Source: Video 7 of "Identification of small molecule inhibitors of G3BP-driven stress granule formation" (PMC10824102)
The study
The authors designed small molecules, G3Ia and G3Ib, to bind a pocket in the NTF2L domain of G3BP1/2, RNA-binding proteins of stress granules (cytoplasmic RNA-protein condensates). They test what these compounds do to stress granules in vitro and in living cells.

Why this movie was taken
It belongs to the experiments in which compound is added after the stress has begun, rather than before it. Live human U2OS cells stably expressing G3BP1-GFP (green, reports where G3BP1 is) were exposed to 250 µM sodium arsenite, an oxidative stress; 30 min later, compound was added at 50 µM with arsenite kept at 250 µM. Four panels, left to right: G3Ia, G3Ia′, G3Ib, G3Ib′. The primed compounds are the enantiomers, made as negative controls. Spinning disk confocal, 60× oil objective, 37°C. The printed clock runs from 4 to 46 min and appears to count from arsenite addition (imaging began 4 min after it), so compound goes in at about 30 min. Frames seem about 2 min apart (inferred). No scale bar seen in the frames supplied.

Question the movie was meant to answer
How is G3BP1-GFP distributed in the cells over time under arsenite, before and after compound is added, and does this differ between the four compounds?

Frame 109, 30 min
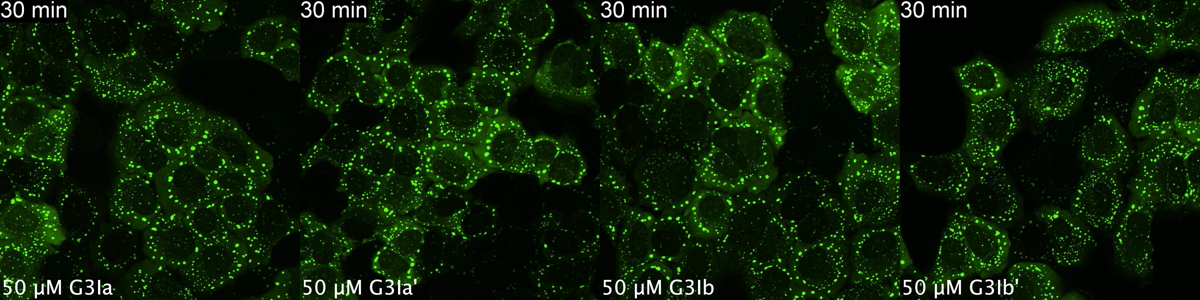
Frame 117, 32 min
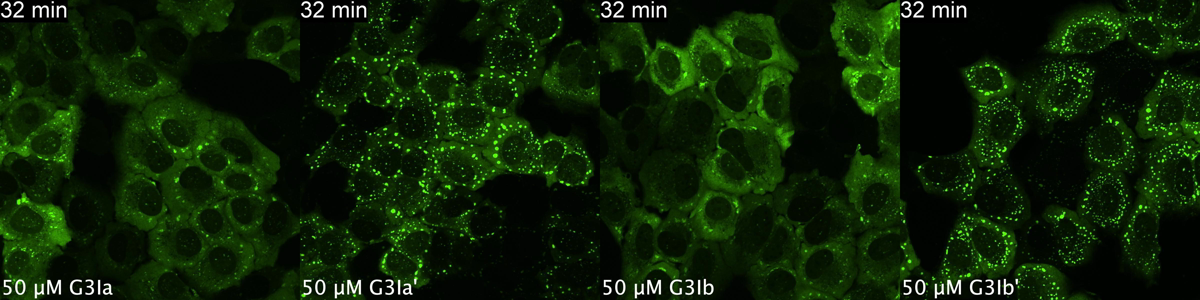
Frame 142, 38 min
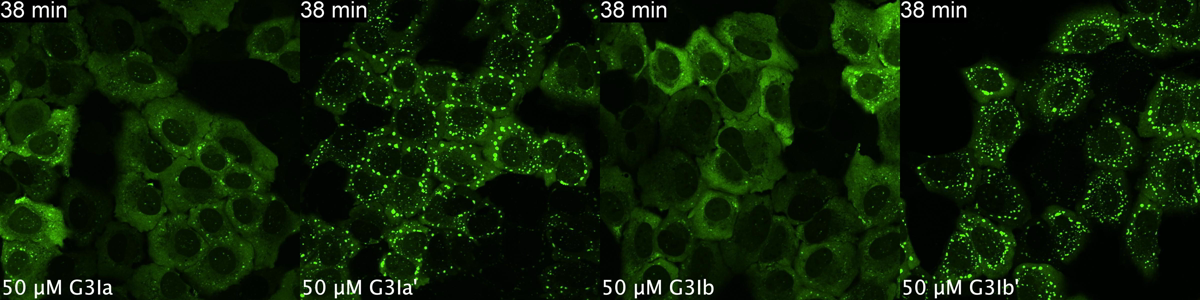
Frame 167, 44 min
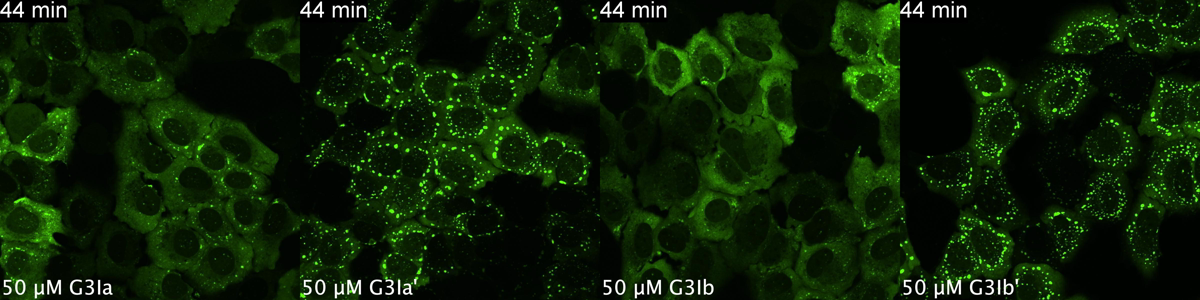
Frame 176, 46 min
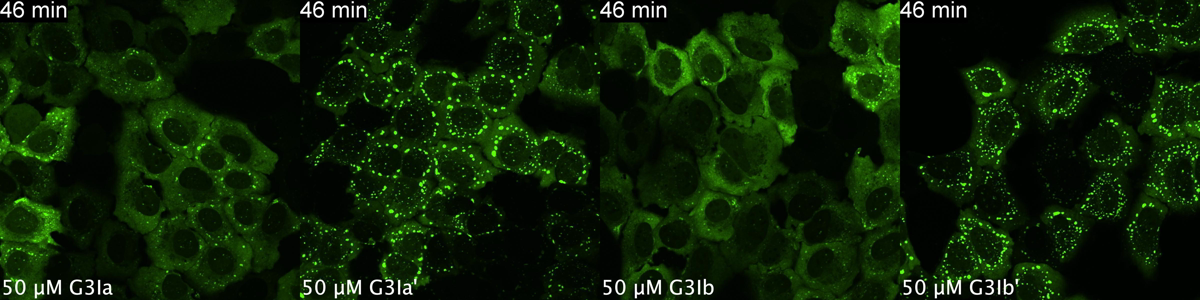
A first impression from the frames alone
G3Ia cells slowly regain cytoplasmic puncta after near-complete dissolution, while G3Ib cells stay almost flat. Frames: both active compounds clear a similar share of granule G3BP1-GFP by 32 min and reach a low at 34-36 min. G3Ia puncta then strengthen to 46 min (by nearly half, per the earlier notes), with fine grain giving way to fewer, larger spots. G3Ib barely changes, and specks inside G3Ia nuclei do not rise with the puncta, so focus is an unlikely main cause. Known: G3Ia is reported to bind G3BP somewhat more tightly than G3Ib, so affinity predicts the opposite order. Inference: intracellular G3Ia may fall (efflux, metabolism, depletion), RNA or Caprin-1 may outcompete it as arsenite continues, or a G3BP1-poor scaffold may slowly recruit G3BP1 again. There is one field per compound.

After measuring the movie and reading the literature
Stress granules partly creep back under drug G3Ia
In the one field shown, small granules slowly brighten again for ten minutes after the drug G3Ia has melted most of them, a rise the paper's own graph already shows for both drugs and larger for G3Ia, which is the weaker binder.

Stress granules form in arsenite, and most vanish within two minutes of adding either active compound. Do they come back under G3Ia but not G3Ib? What cannot be tested comes first: there is one field per compound, no z-stack, no redosing and no compound measurement, so the cause is inferred.

In this field they do return, modestly. Punctate cytoplasmic signal under G3Ia falls from 8.0 to 1.6% and climbs to 2.5% by 46 min, 1.54-fold from 36 min, in 29 of 34 image blocks. G3Ib rises 1.09-fold (23 of 35 blocks); the enantiomers stay at 1.01-1.03. A third of the pre-drug signal is reached. Focus is not the main cause: by 40 min cytoplasmic spots are up 33% while nuclear specks are down 25%, and a blur large enough to explain the whole rise would change specks five-fold. Specks do rise in the last six minutes, so a small late share remains possible. The claimed change to fewer, larger spots is absent: 311 spots become 369 of similar size. Tracked spots brighten (77% of 175 chained), but most of the gain lies away from earlier positions.

The first reader's puzzle rests on a reversed fact. G3Ib is the tighter ligand, 0.15 against 0.54 uM by SPR and 0.7 against 1.5 uM by displacement, so affinity predicts the order seen. A recent review repeats the reversal.

The source paper already plots the effect. In Fig. 4B both active curves reach a low at 34-36 min and rise, about 1.0 to 1.5% for G3Ia and 0.7 to 1.0% for G3Ib. G3Ib is therefore not flat in the authors' data, and the relative rises are similar. The text gives only the initial drop.

The simplest account is incomplete inhibition, with G3BP1 still condensing slowly as arsenite persists. In Fig. 3C, cells given 50 uM drug first still gain granules, to about 1.1% with G3Ia and 0.5% with G3Ib. The 50 uM panels of the example movies also creep up, but there G3Ib gains more (0.63 to 2.13, against 1.67 to 2.64), which goes against the drug order; these are single fields of unequal brightness. Under heat, G3Ia rises 7% before heat ends while G3Ib falls. Recovery from the addition itself may contribute, since enantiomer-treated granules dip and climb back. Loss of G3Ia is known only at 24 h. Return at old granule sites is not established.

Verdict: a small real rise in one field, already plotted by the authors; little is new.

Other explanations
1. Falling effective G3Ia (metabolism, efflux, adsorption). For: at 24 h G3Ia has lost activity at 5 and 20 uM, G3Ib keeps it at 20 uM, while both G3Ia doses worked after 20 min. Against: hours, not 10 min; not needed for the curve. Untested here. About 12% as main cause.
2. Addition transient alone (equal volume of medium added). For: enantiomers dip and recover, and both actives rise in Fig. 4B. Against: enantiomer change from 36 min is small. About 10%.
3. Focus, thickness, display. Against: blur test, steady diffuse signal, enantiomers near 1. For: specks rise from 40 to 46 min. About 5% as main cause.
4. Surviving G3BP1-poor scaffold recruits G3BP1 at old sites. For: 47% of 46 min puncta lie near 30 min granules vs 31% by chance (26-35). Against: newly seen ones 38%, at the edge of the null 25-37 (G3Ib 40% vs 21-35, a slight excess); position 16 min later is a weak test. eIF3, PABPC1 and FXR1 puncta are also reduced at 5 min. About 3%.
The first reader's premise that G3Ia binds more tightly is wrong for the source data, so there is no paradox. A 2026 review has the same reversed order (PMC13036192).

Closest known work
PMC10824102 (source, opened): same experiment, same rise plotted in Fig. 4B. Left over: only that the text passes over it, plus spot-level and focus measurements here. PMC13036192 (2026 review, opened at G3Ia/G3Ib passages): suppression and dissolution, no regrowth in the passages read; lists G3Ib as slightly weaker, contrary to the source table. PMC4450067 and PMC10170197 (search abstracts only, not opened): FGDF motif proteins and Caprin-1/USP10 competition for G3BP. Searches 25-27, 32 and 33 returned no paper on granule return under G3I.

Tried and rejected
Main-cause focus change, bleaching, saturation and drift. Coarsening to fewer, larger spots: not found. Re-nucleation at old sites: overall excess, but newly seen spots at the edge of the null, so left open. Top-hat area at low threshold picks up cell texture (6-11% before granules form), so its absolute values are not used. V8 as a test of regrowth: limited, since heat ends 5 min after compound. V1/V2 50 uM panels as support for the drug order: failed, order reversed. My first draft quoted the wrong values for V1 (its 20 uM panel); corrected here. Not run: per-cell counts, a formal test of G3Ia against G3Ib across replicates (no replicate data), z-stacks.

